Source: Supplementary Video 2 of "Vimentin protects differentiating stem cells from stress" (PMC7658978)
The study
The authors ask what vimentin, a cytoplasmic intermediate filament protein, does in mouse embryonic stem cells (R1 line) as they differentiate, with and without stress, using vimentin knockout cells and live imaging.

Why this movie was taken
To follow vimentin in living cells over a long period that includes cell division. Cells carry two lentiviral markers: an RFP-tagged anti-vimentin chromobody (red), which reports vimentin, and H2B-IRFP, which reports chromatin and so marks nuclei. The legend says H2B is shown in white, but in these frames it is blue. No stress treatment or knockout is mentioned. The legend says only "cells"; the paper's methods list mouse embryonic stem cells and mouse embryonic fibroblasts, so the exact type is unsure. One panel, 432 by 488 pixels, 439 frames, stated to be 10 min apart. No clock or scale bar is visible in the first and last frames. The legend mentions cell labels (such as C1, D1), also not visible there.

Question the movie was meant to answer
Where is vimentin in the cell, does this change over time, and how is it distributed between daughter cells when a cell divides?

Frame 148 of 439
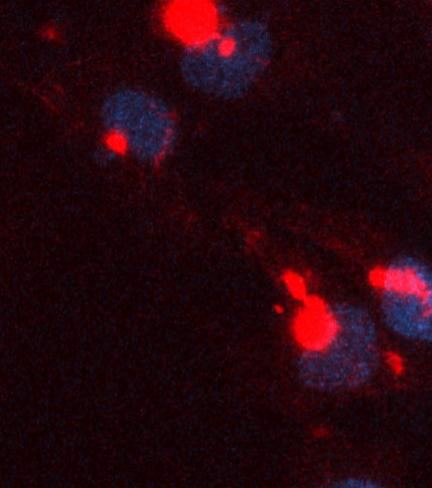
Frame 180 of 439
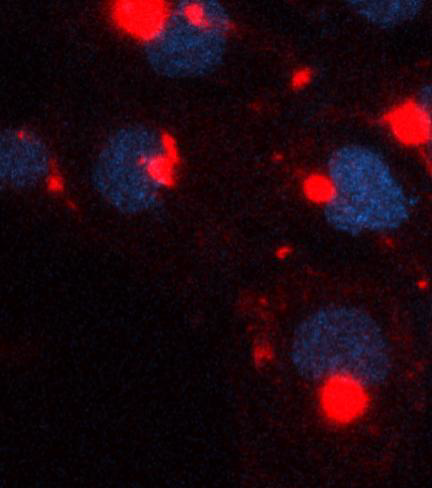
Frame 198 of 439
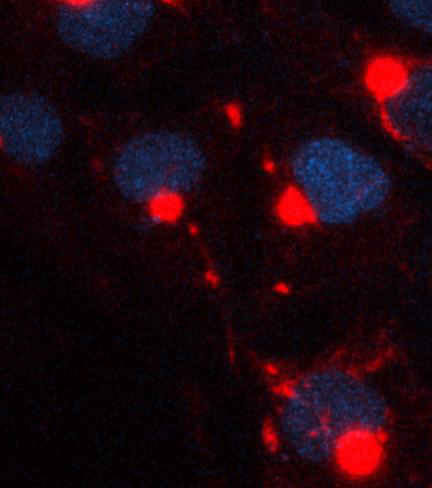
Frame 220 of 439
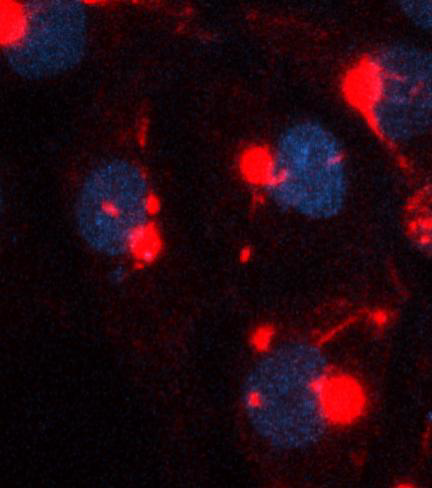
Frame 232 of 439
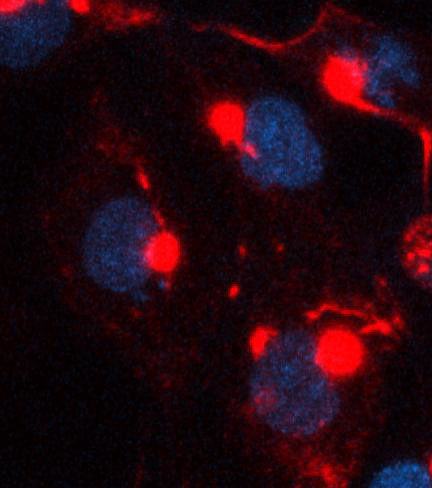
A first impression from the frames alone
Cells left almost without a vimentin body rebuild one and then pass the rebuilt body on unequally, in two successive generations. Frames show thin strands at 126-138, a small body by 148, growth, then unequal passing at 251-255. The unfavoured daughter repeats this: small body at 262-281, larger by 363-404, and one-sided inheritance at 413. Unequal sharing is therefore a state each cell can regenerate, not only a consequence of inheriting an old deposit. A dilution model in which unfavoured lineages stay clear of bodies does not fit. Whether regrowth uses leftover filaments or new synthesis is unknown.

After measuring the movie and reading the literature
Vimentin-poor daughters regrow a body, share it unequally
In one cell family, two successive daughters that missed their mother's dense vimentin body gathered inherited strands into a small new one within hours, enlarged it over about a day, and passed it to only one of their own daughters; the authors already describe the core of this in the movie legend.

What cannot be tested here comes first: the movie does not separate new vimentin from newly made reporter, and no motor or translation block was applied. The claims below are about two cells.

A dividing cell in this movie carries a dense vimentin body beside its nucleus and hands it to one daughter, in 5 of 5 divisions of this family. The question was what becomes of the daughter that misses it. I tracked the family through divisions near frames 123, 251 and 411 and checked the links by eye.

Both poor daughters that could be followed to their own division, 2 of 2, did what the first reader described. In the first, inherited strands shortened and beaded into one spot over about 4 hours. In the second, a spot was there about 1.5 hours after division. The bodies then grew from 418 to 1191 and from 442 to 1443 pixels, at three thresholds alike, and again went to one side. Two later poor daughters are incomplete: one has a small body that barely grew before the movie ended, and the other still has scattered clumps.

A large neighbouring body could have inflated the early totals, so I masked it. Leakage was small. Total red did not rise while the new body formed (231k to 161k, and 234k to 179k), then rose about threefold or more. This fits retraction of inherited strands followed by addition of new material. Saturation may exaggerate the early fall, and H2B signal also rises 1.65-1.96 fold per cycle, so part of the later rise may be general.

Thus "almost without" is true of the body only: poor daughters held about 24, 23 and 34% of the pair's visible red. Simple dilution does not fit, but the reader's step to a state regenerated without the old deposit goes too far, because inherited strands seed the new body.

The other four movies do not test the repeat. Movies 1 and 3 show mainly filaments with no body rebuilt, so the behaviour is not general. One knockout cell shows no red body.

The core is already printed. The legend of this movie says that the daughter inheriting less vimentin forms a juxtanuclear body and then divides it unequally; figures quantify unequal sharing. Rujano and colleagues earlier reported that inclusion-free daughters often form a new aggresome. What remains new is only the timing and the growth measurements.

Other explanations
(a) Body is partly a reporter aggregate fed by continuing chromobody expression (about 20%). For: H2B rises too; 14-25% of HeLa cells with VB3/VB6 chromobodies show granules. Against: no red body in one knockout cell, and red rises faster than H2B. The body was not confirmed by vimentin antibody in this movie.
(b) Tracking error (under 3%): continuous tracks and visible mitoses.
(c) Out-of-focus inherited body returning to focus (under 5% as main cause): strands are seen condensing and growth lasts many hours with little change in nuclear sharpness.
(d) Simple dilution of an old deposit: does not fit U1 or U2, because total and area rise. A weaker form survives: the new body is seeded by inherited strands and poor daughters held about a quarter to a third of the visible signal.
(e) Area change by spreading or rounding: real in F2 (2520 to 1706 px), so area is not mass; U1 and U2 bodies stay compact by eye.
(f) Neighbour's signal counted as U1's: tested and small.

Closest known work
PMC7658978 (source; passages read, figures viewed): same cells, same sequence, stated in words. Left as new: only the timing and size measurements.
PMC1750924, Rujano 2006 (passages opened): nearest outside paper. Vimentin-caged polyQ aggresomes go to one daughter, and in many cases inclusion-free daughters form a new aggresome because expression continues. Differs: polyQ cargo, and the passages read do not follow the new body through the next division.
PMC4544033 (passages opened): vimentin chromobodies and granule rates; reporter caveat.
PMC6744490 (abstract only): mitotic vimentin at the cortex; differs.
Reference 26 of the source (asymmetric vimentin in cell lines) was not found by search and the id I tried was not in the open collection, so it is unread.

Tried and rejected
Tracking swap, focus drift, duplicate frames, background steps and neighbour leakage as main explanations. Body area as a mass measure in favoured cells, because of clipping and spreading. Unmasked territory totals in the first report: replaced by masked values. Favoured-cell totals in crowded late frames were not used. A second rebuild in movies 1, 3, 4 and 10: not testable or not present.

